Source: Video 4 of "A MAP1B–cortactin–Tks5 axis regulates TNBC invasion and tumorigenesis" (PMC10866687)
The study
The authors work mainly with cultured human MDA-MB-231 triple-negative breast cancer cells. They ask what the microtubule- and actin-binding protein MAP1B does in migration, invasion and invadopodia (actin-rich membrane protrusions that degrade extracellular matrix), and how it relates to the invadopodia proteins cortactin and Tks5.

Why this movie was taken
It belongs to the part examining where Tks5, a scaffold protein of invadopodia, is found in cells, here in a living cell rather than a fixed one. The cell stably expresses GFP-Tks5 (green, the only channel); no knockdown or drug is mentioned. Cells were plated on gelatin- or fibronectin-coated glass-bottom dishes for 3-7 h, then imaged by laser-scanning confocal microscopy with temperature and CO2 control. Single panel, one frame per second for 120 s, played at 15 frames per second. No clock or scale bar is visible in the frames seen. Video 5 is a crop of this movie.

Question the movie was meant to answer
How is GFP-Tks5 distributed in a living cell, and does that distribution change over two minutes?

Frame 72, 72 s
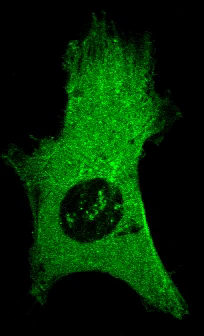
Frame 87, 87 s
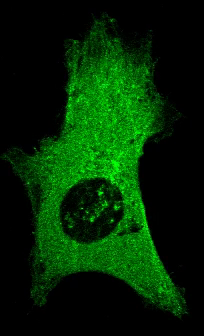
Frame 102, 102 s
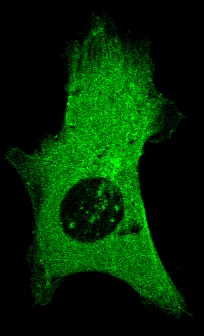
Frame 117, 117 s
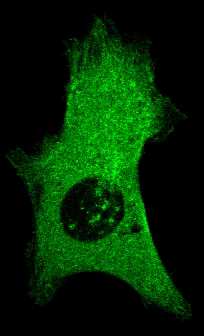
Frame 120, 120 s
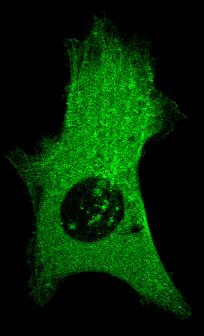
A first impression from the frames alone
The Tks5 foci in the nuclear area survive an apparent rise of the optical plane that removes other low-lying puncta. Seen: between about 56 and 75 s the thin front dims, the thick body brightens, the nuclear outline widens slightly and the lone rear focus disappears, yet the foci inside the nuclear outline stay bright to 120 s with a changed layout. Inference: if the plane did rise toward the nuclear equator, purely ventral invadopodia should have faded with the other basal structures. Tall structures such as cytoplasm-filled nuclear invaginations, invadopodia pushing deep into the nucleus, or intranuclear GFP-Tks5 bodies then become more likely than flat ventral dots. A nuclear or nucleus-penetrating Tks5 pool is not explained by the background. The weak point is that the plane shift is itself inferred.

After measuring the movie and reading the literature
Tks5 spots persist within the nuclear outline
In one cell, bright spots of the invasion protein Tks5 stay visible inside the nuclear outline while the image appears to change height, about half of them at the same places, but cytoplasmic features cross the same area late on, so nothing here requires Tks5 inside the nucleus and the depth of the spots is untested.

First, the limits. This is one cell, one plane and one colour. No test available here measures depth, so where the spots lie is inferred.

The cell carries bright GFP-Tks5 spots inside the dark outline of its nucleus. The first reader argued that they outlast a focal rise that removes other low-lying spots, and so might be tall, nucleus-penetrating or intranuclear.

The brightness change is real and uneven. Cytoplasm beside the nucleus goes from 49 to 117 grey levels, while front/body falls from 1.36 to about 0.65 and the nucleus darkens relative to cytoplasm. Gain or bleaching would not do this; a rising section or a thickening, tilting cell would.

Spots remain in the nuclear outline throughout, 23-32 per block. Do the same spots survive? In part. Of the 15 strongest in frames 21-30, 8 still have a match in frames 101-110, against 5 of 15 at the front, 4 of 15 in the upper body and 7 of 15 at the rear. That modestly favours the reader, although spots are easier to detect on a dark nucleus. Against it, followed positions lose about half of their contrast, much as elsewhere, and the layout drifts steadily from the first frame. The lone rear spot fades largely because its background doubles.

The premise that low structures should have gone is weakened. At frames 100-120 a spot moves 16 pixels inside the nuclear outline, further and longer than in any of 40 shuffled controls. The authors arrow it as a vesicle going to an invadopodium-like structure (Fig. 5D). Some cytoplasm over or under the nucleus is therefore still in the section. One focus starts as a cytoplasmic tongue from the nuclear edge and becomes an island, which suggests a dent or fold.

I favour invadopodia-like clusters against the nucleus, some in shallow dents (65%). Early spots are 1.6-1.75 times brighter than cytoplasm; late ones are only about 1.1 times, so filled folds may contribute. Evidence against me: other GFP-Tks5 cells in Video 3 and Figs 5C, 6 and 7 show no such cluster, and no invadopodial marker was imaged in this cell.

The favoured reading is not new: invadopodia under the nucleus, denting it by 400-500 nm, are published, with dents in MDA-231 cells, and the source paper calls these foci invadopodium-like.

One side result: by eye, Fig. 5D's 0-120 s panels match frames 96-120, implying 5 s per frame rather than the stated 1 s. If the figure is right, the movie lasts ten minutes. A z-stack with lamin and actin would settle depth.

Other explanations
1. Cytoplasm-filled nuclear folds or invaginations cut at successive heights, without special Tks5 enrichment: 20% as main cause, and a likely contributor late. For: tongue becoming an island in 1 focus, outward spread, late foci near cytoplasmic brightness. Against: early foci 1.6-1.75x cytoplasm; layout changes steadily from frame 1.
2. Tall invadopodia pressing into the nucleus beyond the known 0.4-0.5 um: 6%. For: better persistence than front and upper-body spots while the nucleus darkens relative to cytoplasm. Against: depth unmeasured; cytoplasmic features still in the late section.
3. Intranuclear GFP-Tks5 bodies: 4%. For: position in projection, same persistence. Against: 1 focus emerges from cytoplasm, a vesicle goes to another, nucleoplasm is dark, no such pool in the fixed-cell figures viewed.
4. Other, including lysosomal/autophagic GFP-Tks5 accumulations near the nucleus (seen in Fig. 7 with bafilomycin or MAP1B loss, not in its vehicle cells) or display artefact: 5%. Gain, bleaching and repeated frames are disfavoured.
Focal movement against cell thickening or tilt remains undecided.

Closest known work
Nearest opened: PMC4377574 (passages), Sci Rep 2015: over 80% of A375 invadopodia under or next to the nucleus, actin cores denting it 400-500 nm; dents also in MDA-231. Same: Tks5-marked structures against the nucleus. Differs: EM/TIRF proof of dents there, no depth here. Left as new: only weakly, a GFP-Tks5 cluster in 1 living cell that persists somewhat better than front spots through an apparent height change.
PMC10866687 (source, opened): same cell, foci called invadopodium-like.
PMC12699180 (opened by keyword): invadosome Tks5 with nuclear stain; passages returned report no nuclear pool.
Abstract only: PMC6814785 and PMC9243388, PMC4380437 (Tks5 appears exclusive to invadopodia).

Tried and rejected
My first conclusion that nuclear spots survive no better than others: narrowed, since a two-way spot-matching test favours nuclear over front and upper-body spots. Early moving track: within shuffled controls, dropped. Gain, bleaching, saturation, repeated frames. Nuclear edge sharpness as a height gauge: inconclusive. Texture correlation in the dark nucleus: contaminated by foci halos. One kymograph saturated. Not possible: z-position, second marker, numerical matching of Fig. 5D.

